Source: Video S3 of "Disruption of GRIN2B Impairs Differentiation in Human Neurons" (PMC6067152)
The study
The authors make forebrain neural progenitor cells and neurons from human induced pluripotent stem cells, with or without mutations in GRIN2B, which encodes a subunit of the NMDA-type glutamate receptor, and examine how the cells differentiate and signal.

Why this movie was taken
It is the control recording in a set of four (control, patient mutation, and two gene-edited lines). Control-line cells, differentiated for 21 days from progenitors, are loaded with the calcium indicator Fluo4 (grey scale, brighter when calcium in the cell rises). Single panel, live widefield imaging in a dish. According to the methods, pictures were taken every 400 ms for 5 min, vehicle (culture medium) was added at picture 120 and NMDA (2 µM final) at picture 240; the movie was exported at 20 frames per second. A label at top left reads "NMDA" in the last frame. The frames shown carry no clock or scale bar, and how movie frames map onto the acquired pictures is uncertain.

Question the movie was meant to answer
Does Fluo4 signal in control neurons change after vehicle or NMDA is added, and if so when, in which cells and by how much?

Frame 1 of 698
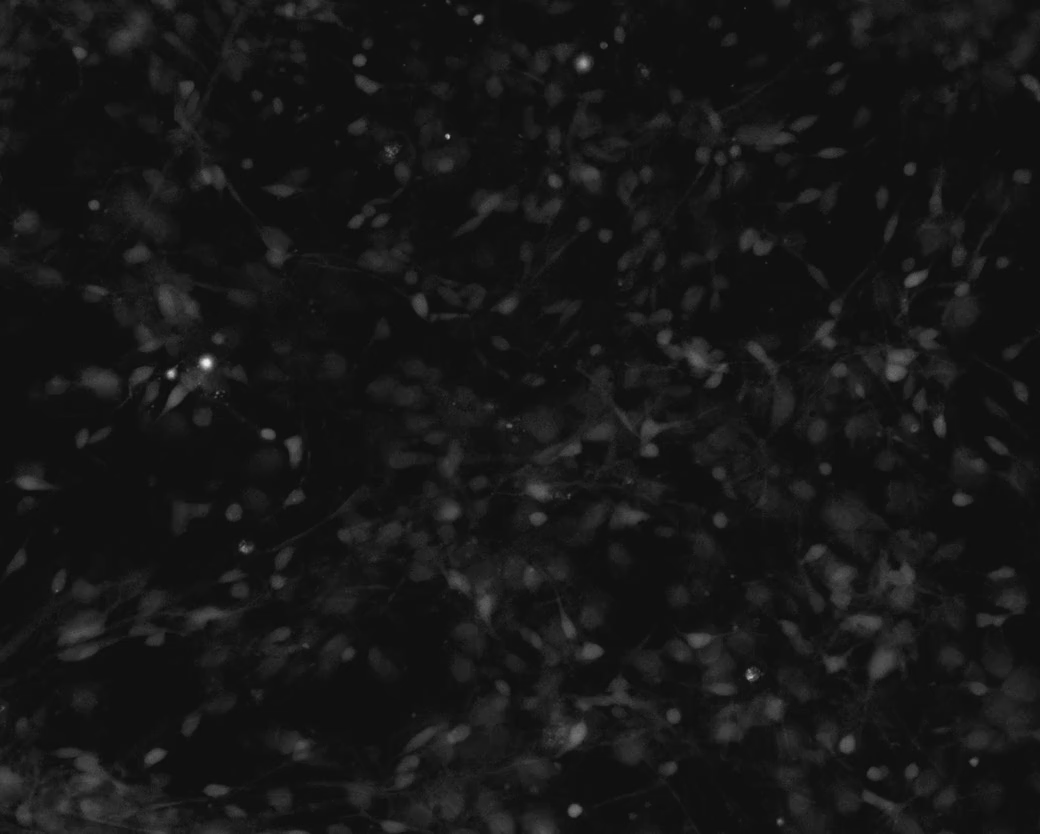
These are human forebrain neurons 21 days out from progenitors, probably still mixed with immature cells, and most hold calcium near its resting level. Spindle-shaped and tapered somata send out thin processes, some running between clusters, so neuronal shape is established, though the frame cannot show whether synapses work. In neurons generally, pumps and exchangers keep cytosolic calcium near 100 nM, about ten-thousand-fold below the outside, so even a brief channel opening can raise it sharply.

The experiment probes one such route. NMDA receptors pair GluN1 with GluN2 subunits, and GluN2B, encoded by GRIN2B, predominates early in development. The channel needs agonist plus glycine or D-serine, and depolarization to expel its magnesium block; calcium then enters directly, and voltage-gated channels can add more. Vehicle comes first, to separate receptor activation from disturbance by the addition itself.

Somata are uniformly dim, as expected before stimulation. Fluo4 is not ratiometric, so differences between cells also reflect dye loading, thickness and focus; only change within a cell will be informative. A few compact, very bright round bodies and speckled ones are probably dying cells with failed calcium control or trapped dye, although a single frame cannot exclude a spontaneously active cell.

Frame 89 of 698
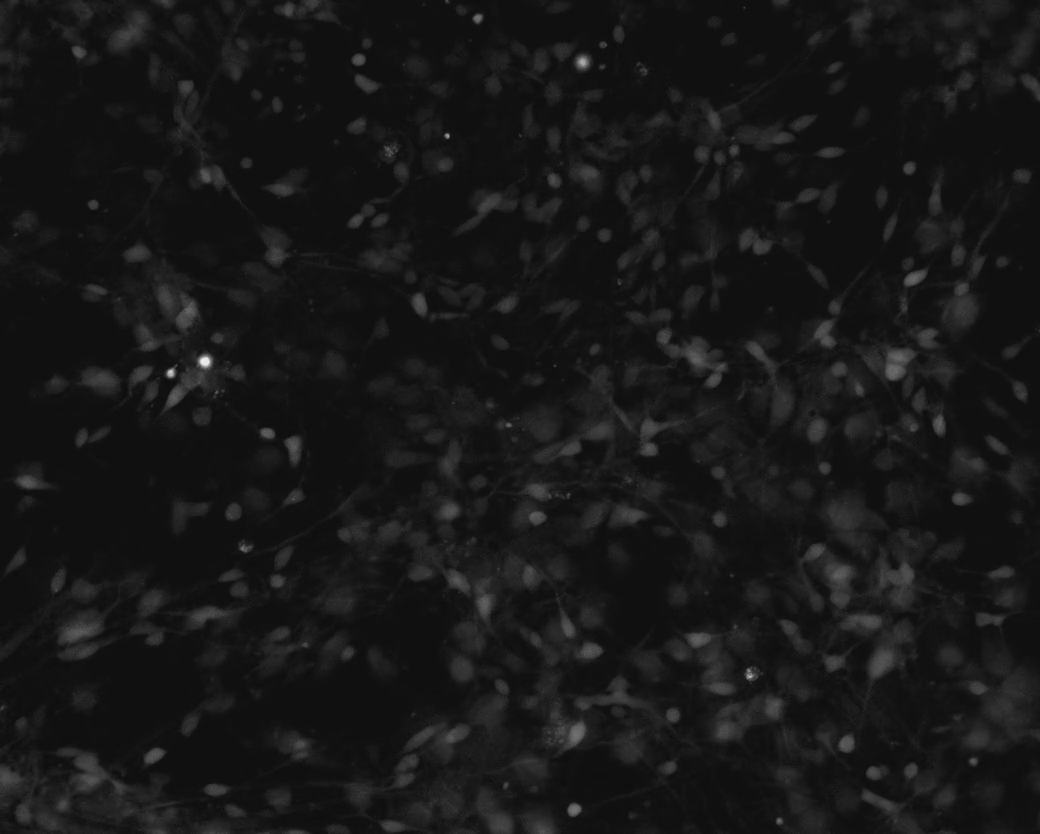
Most neurons stay near resting calcium through this stretch, with pumps and exchangers apparently balancing the leak, but a scattered minority are spontaneously active. About 1 in 12 of the somata followed raises its Fluo4 signal and recovers, typically staying up for about 12 seconds, while its neighbours stay level. Several of these are soft, round cells lying just out of focus, and a pair of adjacent ones near the right edge rises together at about 18 seconds. No rise spreads through the culture or along the processes. If movie frames follow the acquired pictures roughly one to one, this is still before vehicle, so it serves as the baseline.

The rises come at different times in different cells and reverse while other cells hold steady, so a focus shift does not explain them. Such slow transients are common in differentiating human neural cells, where they depend on both calcium entry and internal stores (PMC5671755, midbrain line). One small rounded structure, smaller than a soma, pulses about every 6-9 seconds, which could be a rhythmic local calcium event.

The brightest compact body on the left stays bright throughout, which fits a dying cell or trapped dye. A rounded soma in the cluster beside it begins to brighten near the end of the interval. A compact round cell at the upper left shows small reversible rises, so a compact shape alone does not mean a cell is dead.

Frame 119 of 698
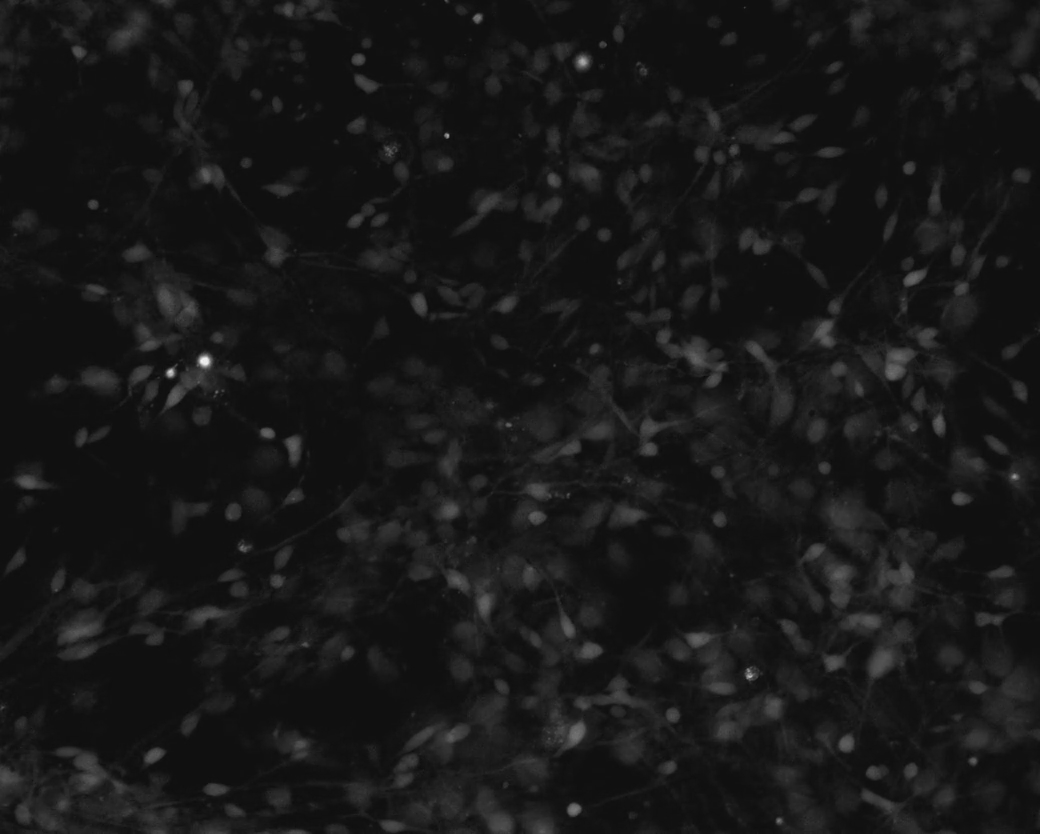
Most neurons still hold calcium near rest, and the population level does not move, so these roughly 12 seconds complete a baseline with no shared rise if movie frames match acquired pictures. Scattered single-cell events continue. The rounded soma in the cluster beside the brightest dead-looking body peaks about 2 seconds into the interval and has nearly returned by the end. With its earlier onset that makes a rise and fall over roughly 15 seconds while the somata touching it stay level, so a spontaneous calcium transient cleared by pumps and exchangers explains it better than focus. The small rhythmic structure pulses again. Quiet somata do not mean NMDA receptors are absent: without enough agonist, or with magnesium still in the pore, they would pass little calcium.

A faint blurred spot near the right edge drifts past a neuron by two to three cell widths and sharpens to a bright point. It is probably dye-filled debris coming into focus, since it moves freely and does not fill a soma or process as a cellular calcium rise would.

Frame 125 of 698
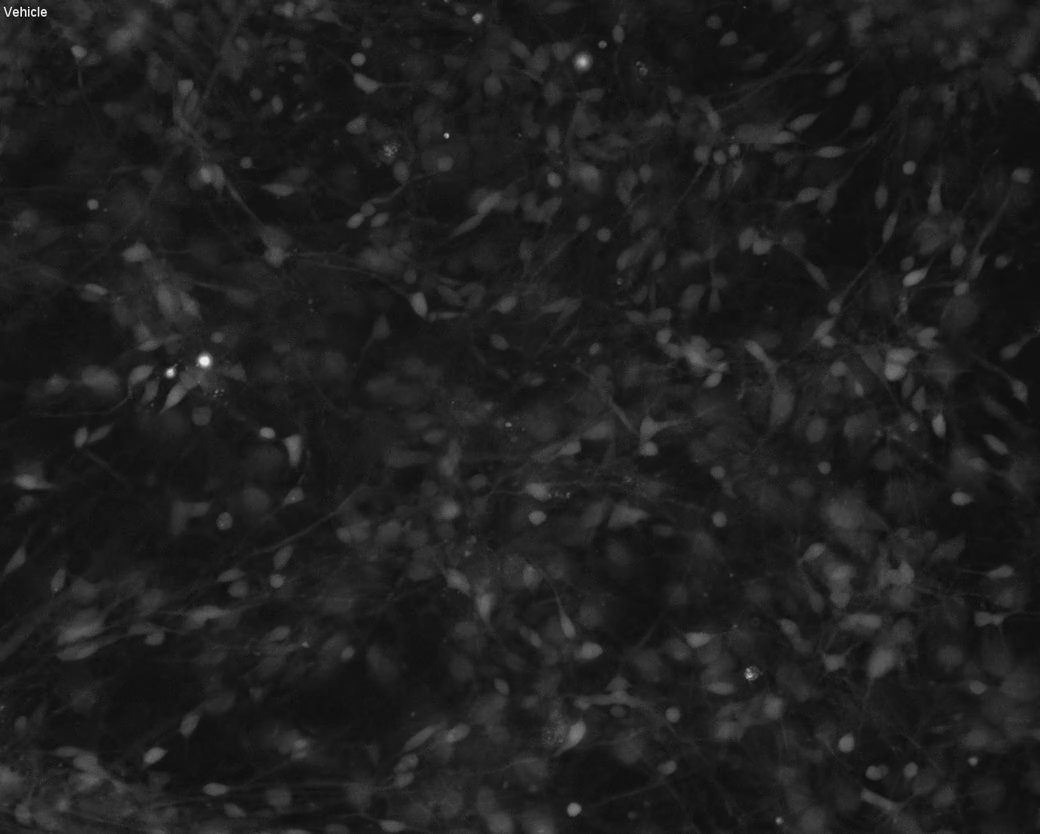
The neurons meet the vehicle here and show no clear calcium response in the roughly 2 seconds that follow. The "Vehicle" label comes on at frame 120, so movie frames match acquired pictures at least up to this point. Somata and the spaces between them brighten together within one 400 ms picture and then ease, and most somata gain little beyond their surroundings. A calcium rise would be confined to cells and would vary among them, so this haze probably comes from the addition itself, such as stray light or fluorescence in the medium. It also lifts faint processes above the black level of the display, so their greater visibility is weak evidence for calcium entry.

Fluid flow does reach the cells: the drifting bright point and a speckled body are gone, supporting the debris reading, and one round cell is nudged sideways. The attached neurons stay in place, apparently without strong, immediate mechanically triggered calcium entry, though slower responses remain possible.

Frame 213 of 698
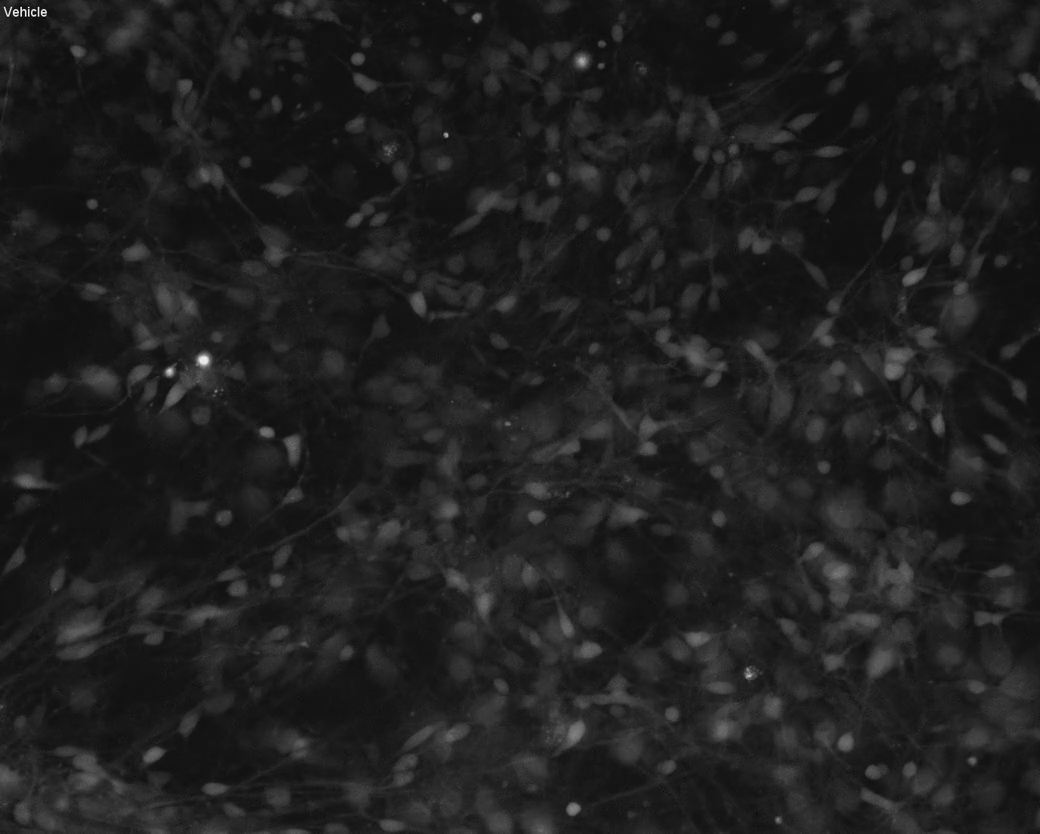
Isolated calcium transients continue in vehicle and are most numerous about 8-19 seconds after the addition, while the majority of the culture shows no transient. About 1 in 8 of the somata followed rises and recovers over this interval, against about 1 in 12 in an equally long baseline stretch. The strongest is an elongated soma beside the speckled body in the right-hand cluster: it starts to brighten about 9 seconds after vehicle, peaks at about 14 and is back by about 28. The faster rise and slower fall fit calcium entering through channels or leaving the ER, then being pumped out; Fluo4 cannot tell which. Many other events are smaller and lie in soft, round cells just out of focus, scattered across the culture.

About a third of the cells active before vehicle fire again here, and near neighbours are no better synchronized than distant cells. This favours cell-intrinsic activity over a spreading wave. The loose clustering after the addition could be a delayed reaction to flow in some cells, since mechanical disturbance can open calcium channels in cultured neurons (PMC10673841), but the increase over baseline is too small to settle it. By the last few seconds the activity has died down and much of the haze has cleared. Vehicle therefore triggers no culture-wide response, but single-cell transients must be discounted when judging NMDA.

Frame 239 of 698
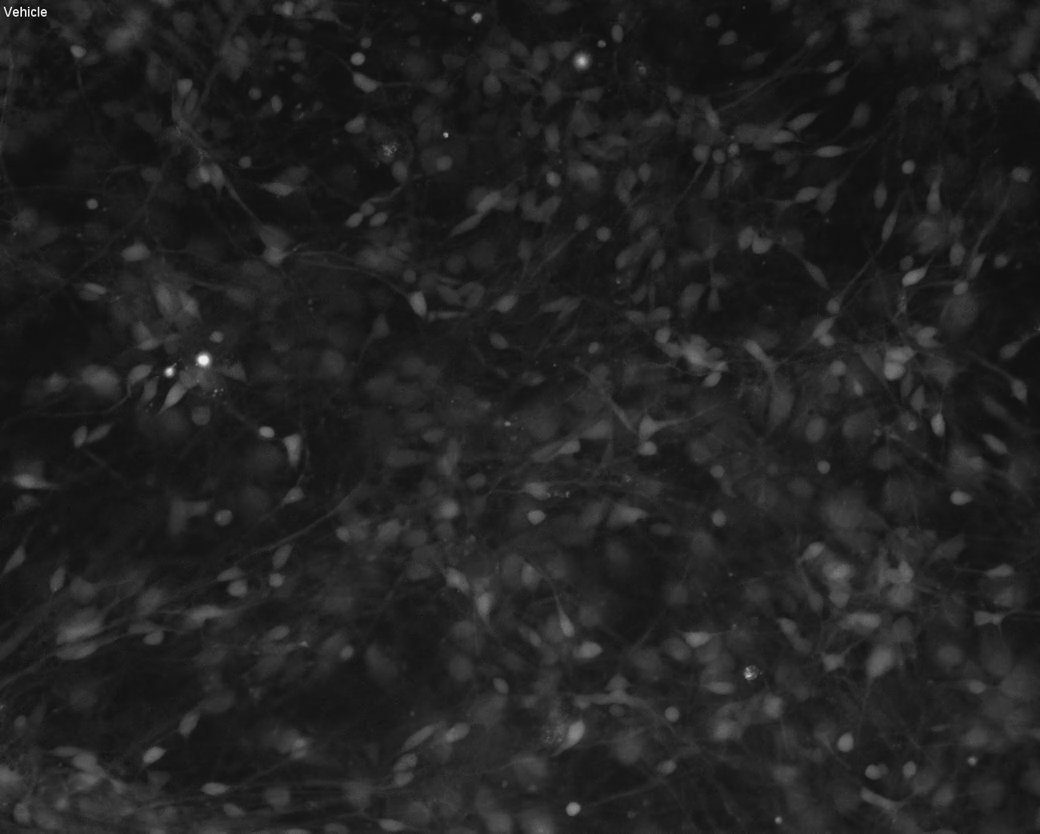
Most neurons keep calcium near rest through these roughly 10 seconds, the last of the vehicle period if movie frames still match acquired pictures. Measured against their surroundings, most somata hold level, with no shared rise. About 48 seconds after vehicle, this makes a delayed culture-wide response to the addition less likely.

A few cells are still active on their own. One elongated soma in the upper central cluster, which also rose about 13 seconds after vehicle, is up again early in the interval and has faded by its end. The compact round cell at the upper left, which showed small rises earlier, does so again. Such repeats in the same cells fit intrinsic spontaneous activity.

The spaces between cells brighten slowly while fine detail softens, so a slight focus drift or returning haze explains that gain better than calcium entry into neurites.

The steady state probably reflects channel leak balanced by pumps and exchangers, with little net NMDA receptor activity. It provides the within-cell reference for NMDA: a receptor-driven response should raise signal in many somata above this level soon after agonist arrives, and should outlast any haze from the addition.

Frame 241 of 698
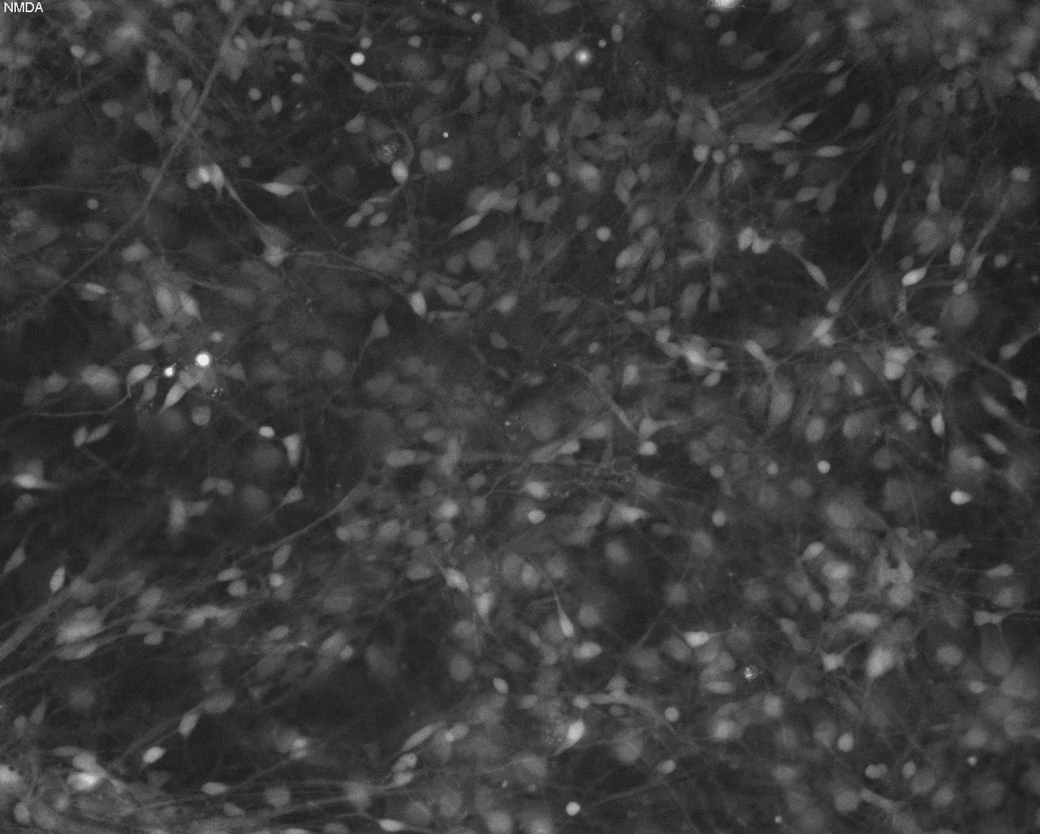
NMDA has only just reached the neurons, and most of them probably begin to let calcium in at once. The label changes on schedule, so movie frames still match acquired pictures. Within 400-800 ms the typical soma gains about 60 per cent over its level before NMDA after the light between cells is subtracted, and nearly every soma takes part; vehicle gave a far smaller net step. The spaces between cells brighten too, about twice as much as with vehicle, so haze or out-of-focus light from responding cells adds to the picture. A bright, apparently dead body gains only about as much as the background, which argues against a change in lamp or display gain. Focus has shifted somewhat, since a long neurite and several faint somata now stand out, so part of the step may be optical.

Flow displaces weakly held cells: one round cell disappears from its place among the left-hand neurons, and a bright body appears at the top edge.

NMDA receptors can open within tens of milliseconds of binding, but mixing takes longer, and 2 µM is low: a comparable study of human neurons with Fluo4 used 50-300 µM (PMC8661903). A real response should persist or grow in somata.

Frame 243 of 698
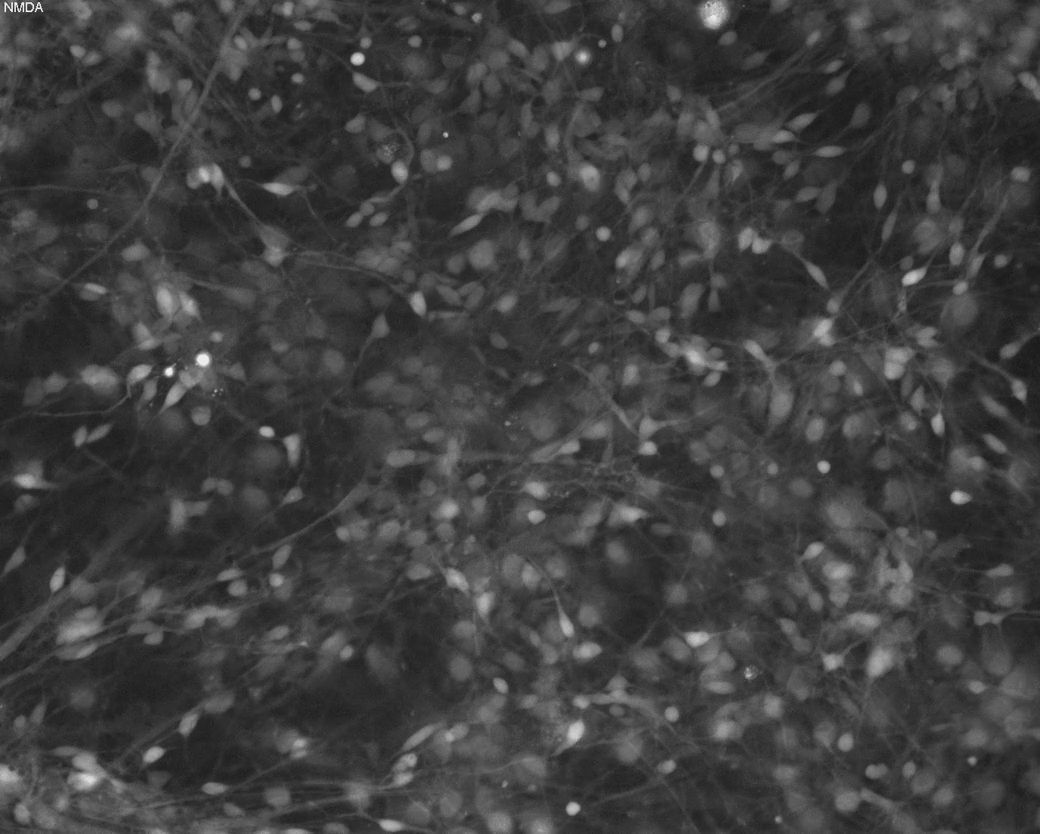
The neurons keep taking up calcium, little more than a second after NMDA arrived. About three quarters of the somata followed gain further over their surroundings in these 800 ms, and roughly a fifth gain strongly, including one in the upper central cluster and one where processes converge farther right. The spaces between cells brighten slightly at the same time, but much less than these somata, and fine detail does not sharpen overall, so neither added haze nor focus accounts for the gain.

The unevenness would fit cells differing in maturity, receptor number or resting voltage. With magnesium blocking the pore, 2 µM NMDA probably admits little calcium until a cell depolarizes. A single brightening soma could be a spontaneous transient, but a simultaneous gain in most of the population is unlike the scattered events in vehicle.

The body at the top edge has moved farther into view and looks round and speckled, so it is probably a loose dying cell carried by flow.

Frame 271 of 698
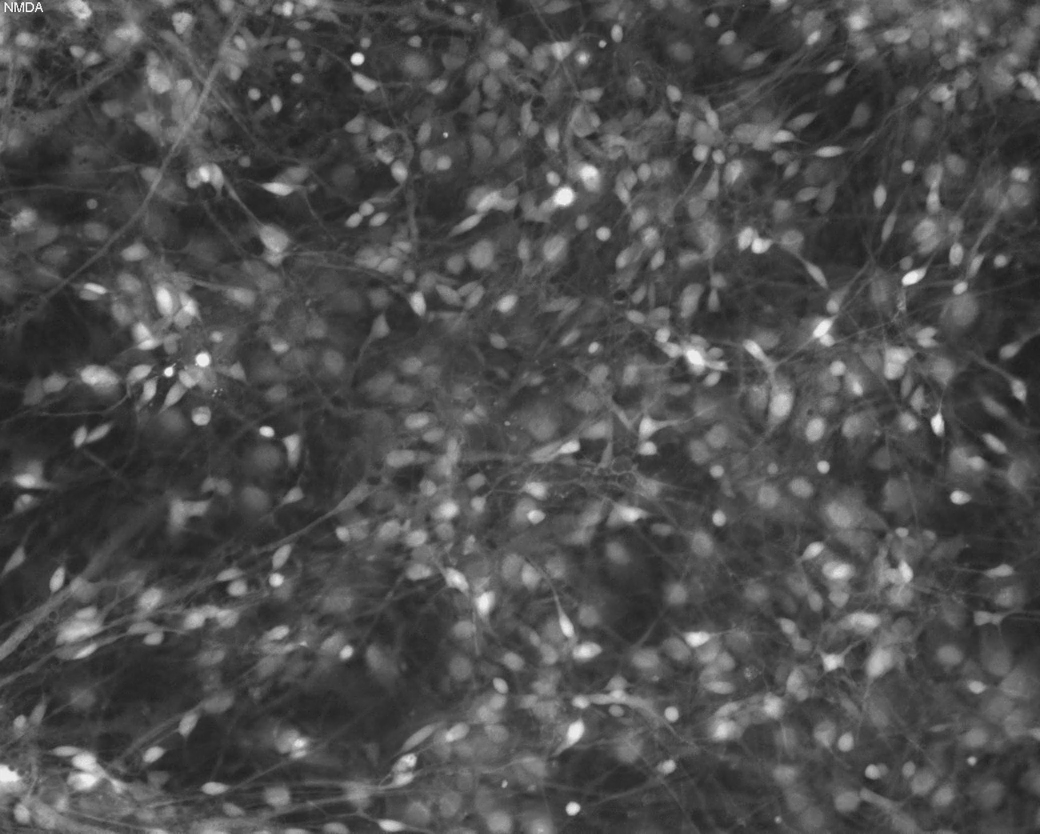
Nearly all the neurons now hold raised calcium, the first sustained, shared response in this recording. Fluo4 signal above the surroundings climbs in about 96 per cent of somata after frame 243 and stands at about 2.5 times its level before NMDA by 12 seconds. Individual cells reach half of their final gain at different times, most often about 2-7 seconds after NMDA, and the population is still creeping upward at the end of the interval. The spaces between cells brighten further too, but by much less, and probably in part with out-of-focus light from responding cells. Vehicle gave no comparable rise, so receptor-driven entry is the likelier explanation, although a small focus contribution remains possible.

The gain is uneven. Somata where processes converge brighten most in absolute terms, while pale cells gain less but rise by at least a similar proportion, so part of the contrast between them probably reflects dye loading and depth. The gradual climb probably reflects NMDA mixing in and depolarization progressively relieving magnesium block, with voltage-gated channels perhaps adding calcium. The soma in the upper central cluster that brightened early stays bright, which argues against a brief spontaneous transient.

The loose speckled cell drifts past that soma and sharpens, probably as it sinks into focus, so its brightening is no NMDA response.

